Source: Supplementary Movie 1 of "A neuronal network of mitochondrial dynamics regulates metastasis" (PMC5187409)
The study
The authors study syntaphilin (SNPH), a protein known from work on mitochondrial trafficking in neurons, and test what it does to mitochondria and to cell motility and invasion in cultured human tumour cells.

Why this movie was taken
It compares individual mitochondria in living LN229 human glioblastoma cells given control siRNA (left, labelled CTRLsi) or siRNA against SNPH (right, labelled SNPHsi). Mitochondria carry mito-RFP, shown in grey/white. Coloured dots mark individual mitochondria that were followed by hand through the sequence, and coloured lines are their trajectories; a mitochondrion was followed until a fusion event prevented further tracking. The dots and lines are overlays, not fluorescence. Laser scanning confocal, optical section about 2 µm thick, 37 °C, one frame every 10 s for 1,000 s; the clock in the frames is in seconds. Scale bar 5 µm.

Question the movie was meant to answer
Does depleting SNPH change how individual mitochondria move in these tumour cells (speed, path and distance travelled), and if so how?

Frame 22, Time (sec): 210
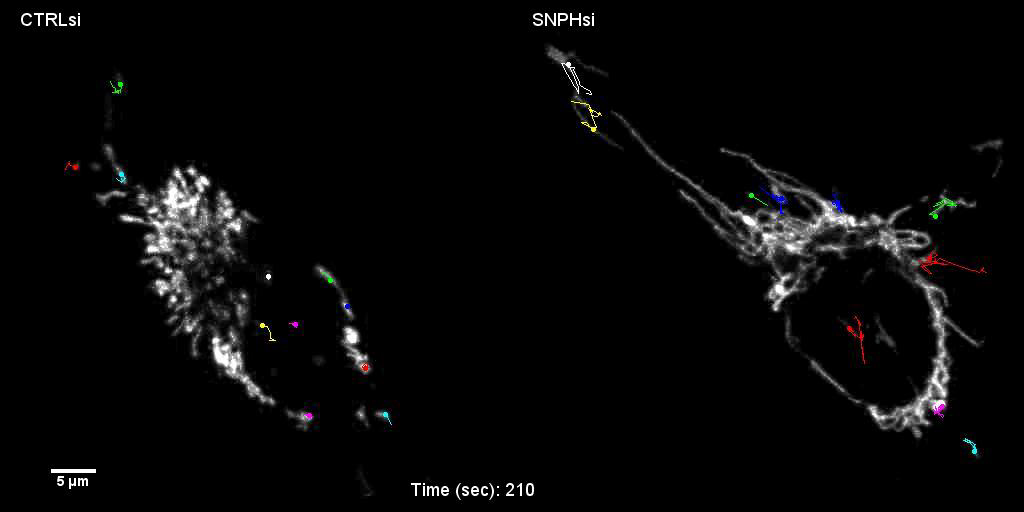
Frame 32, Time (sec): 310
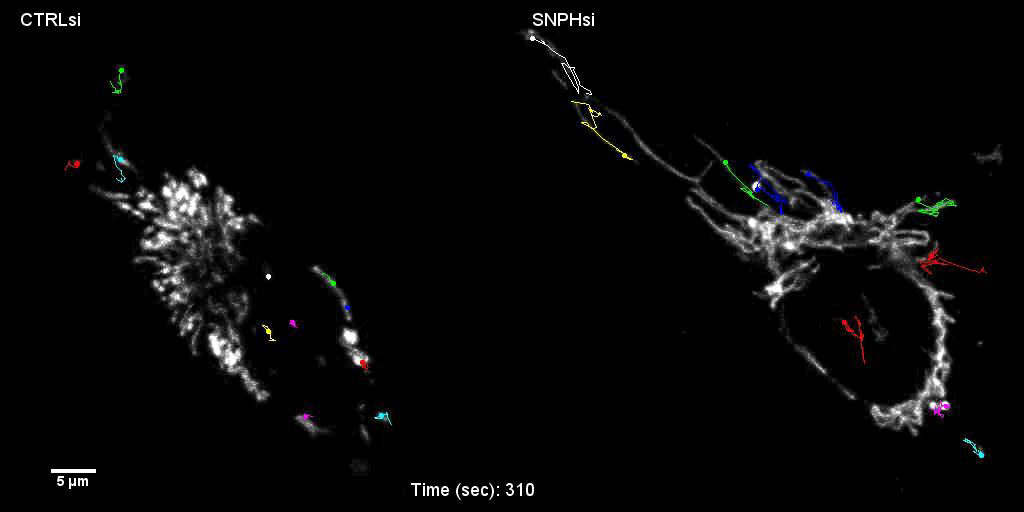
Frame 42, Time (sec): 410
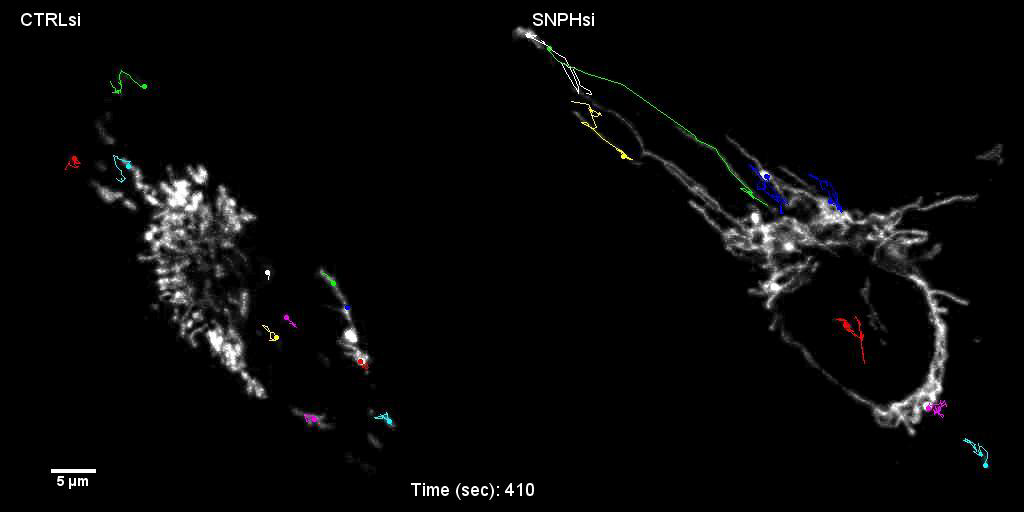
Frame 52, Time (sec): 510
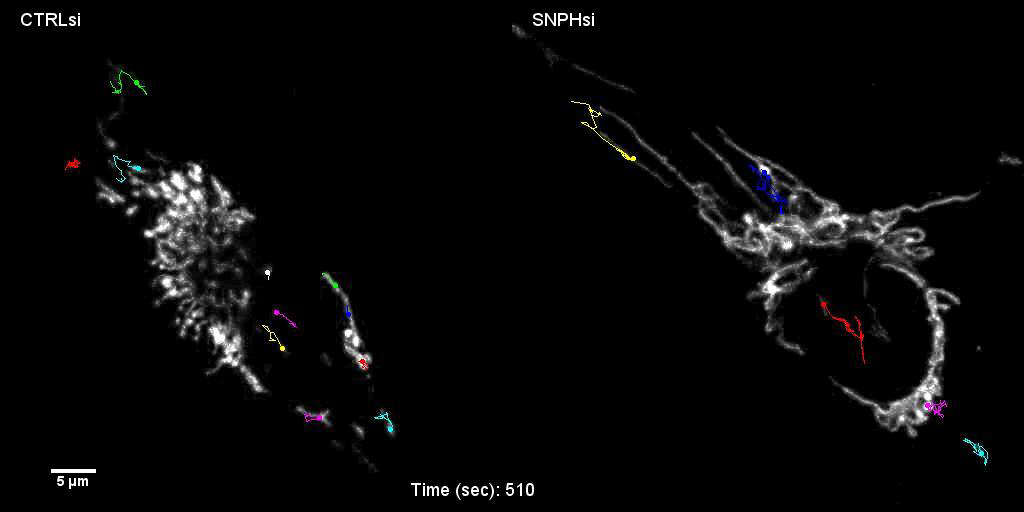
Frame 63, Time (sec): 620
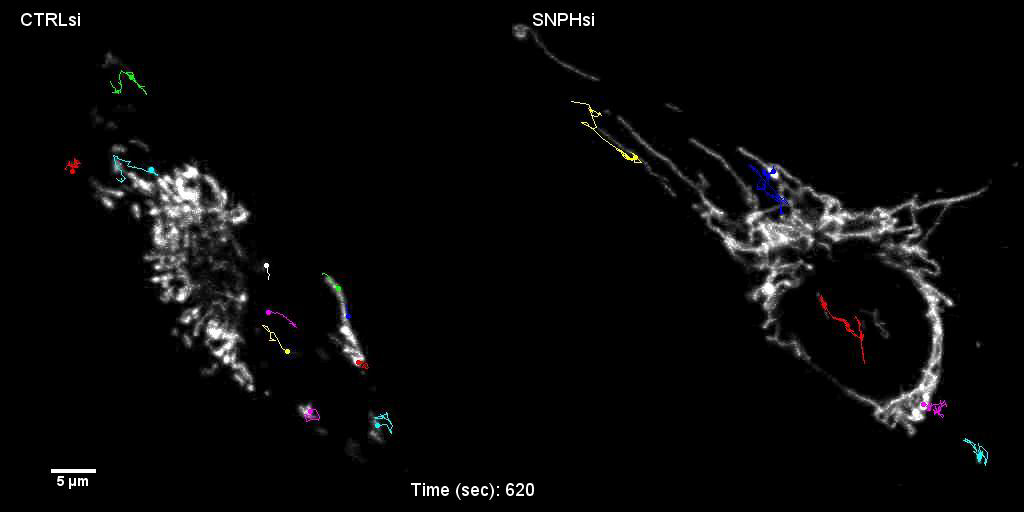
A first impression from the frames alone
Control mitochondria appear to join end to end and come apart again while their tracks continue, so track survival may not measure fusion equally in the two cells. Seen: at the start the tracked mitochondria in this chain are separate grains or short rods. From about 310 s the outer one elongates toward its neighbour, and by about 510-650 s two or three tracked marks lie on one nearly continuous curved structure. From about 770 s the chain looks beaded again. All three tracks continue. Established: tracking was to stop at fusion, and mitochondria can also touch or fuse transiently and separate. Inference: either these are contacts without matrix mixing, perhaps lined up on one microtubule, or they are brief fusions that did not stop the tracks. My earlier comparison (four of ten tracks surviving with SNPH siRNA, ten of eleven in the control) took track loss as a hint of more fusion. This chain weakens that, because fusion may be easier to call against a tubular network than in a chain of beads.

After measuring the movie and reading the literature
Tracked control mitochondria link up, tracking carries on
In one chain in one control cell, two separately followed mitochondria become one continuous-looking thread for about 14 minutes while both are still tracked, so a track that continues in this movie does not prove that no joining occurred.

Not shown, first: fusion itself, because matrix exchange was not tested, and any difference in how fusion was scored between cells. The one test of the latter that I could run did not support it.

What is seen comes from 1 chain in 1 control cell. Along the far side of the nucleus lie a rod (green track), a bead (blue), an untracked bright mass and a small bright body (red). The green rod sends a thin extension to the blue bead, reaching it at about 170 s, earlier than the first reader wrote. The gap is dark before; afterwards the valley is about 0.24-0.63 of the flanking brightness, and the link is present at 1000 s. The pair beads but is not seen to part. The blue end meets the bright mass at about 400-480 s. The bright bead then slides up about 1.8 µm, and a gap opens below it, clearest at 930-990 s. So the late gap is not a reversal of either join. All three tracks continue.

I favour true fusion for green-blue (about 60%): the extension grows, lasts about 830 s and the product bends as one. The persistent dip, the 2 µm section and compressed video leave close contact open. At the second join, signal moves from mass to rod with the sum conserved, but the bead's sliding explains that equally well.

The Methods say tracking ran until fusion 'prevented continued tracking', so a joined mitochondrion that can still be pointed to may be kept. This is my reading.

Were the cells treated differently? Of 6 SNPH track endings, 1 is a clear join, 1 is plausible by eye, 1 was already connected to the network for at least 9 frames while tracked, and 3 are unclear; the 1 control ending shows no join. Tracks therefore continued in contact in both cells, and track loss is a poor fusion measure in either. The paper does not use it so: Fig. 2 and Supplementary Fig. 4 plot motion, and Fig. 3a uses an algorithm. Its marks in Movie 2, on the same cell, fall near both joins, but also call fission on an isolated bead.

Mitochondrial joining and the confusion of contact with fusion are well described; the nearest paper opened is PMC7773280. What remains is a caution about one chain.

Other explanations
1. Close contact on one microtubule or in one corridor without fusion (about 30% green-blue, about 45% blue-mass). For: persistent dip, alignment along the cell edge. Against: growing extension, about 830 s persistence. No microtubule channel is shown.

2. Brief fusion then fission (kiss-and-run; at most about 35% for the lower chain, under 5% green-blue). For: continuous at about 480-700 s, gap at 930-990 s. Against: neither join visibly reverses; the gap is at another site.

3. Focus or projection of one already continuous mitochondrion (about 10%). For: thin section. Against: the bridge extends progressively over 130-170 s.

4. Overlay or compression artefact (under 3%). Against: grey signal in dozens of consecutive frames.

5. Track loss does reflect more fusion with SNPH siRNA. Not excluded. For: the separate algorithm reports more fusion and fission; 5.8 versus 1.5 purple marks per frame in the two panels (SNPH panel matched by eye, not normalised to mitochondrial area). Against: only 1 of 6 SNPH endings is a clear join.

6. Track loss reflects faster motion, dimness or clutter rather than fusion. For: 3 of 6 SNPH endings and the 1 control ending show no clear join. Not resolved.

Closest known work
Nearest opened: PMC7773280 (passages): close mitochondria joined by a low-intensity bridge give false fusion/fission calls; also shows kiss-and-run in 3D. Same ambiguity; differs in being software, not manual tracks.

PMC3359327 (opened, passages): fusion-fission sequences in HeLa and MEF cells with photoactivated-GFP comparison. Same kind of event, with a matrix test that is absent here.

PMC3986258 (opened, passages): passing mitochondria can mimic fusion then fission; requires 10 s persistence. Green-blue meets that, which does not prove fusion.

PMC3981180 (opened, passages): contiguous mitochondria can couple without matrix exchange. Supports keeping contact as a rival.

PMC5187409 (source, opened): algorithmic fusion in the same cells; silent on this chain's tracks.

PMC10184899 (search result only, not opened): network tracking through fusion and fission.

Left as new: only that, in this movie, 1 control chain kept its manual tracks after joining. No search result raised this for syntaphilin.

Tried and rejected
Unequal fusion scoring: tested on all visible track endings and not supported. In that test the automatic dot finder for the long green SNPH track landed on its line, not the dot, so its component sizes are discarded and the frames were judged by eye; component sizes of other tracks flicker with threshold.

Matrix mixing from signal redistribution: ambiguous, because the bead slid. Movie 2 fusion marks as proof: rejected on base rate and on fission marks over an isolated bead. Red-dot search and mass-edge following failed and were dropped. First colour detection failed.

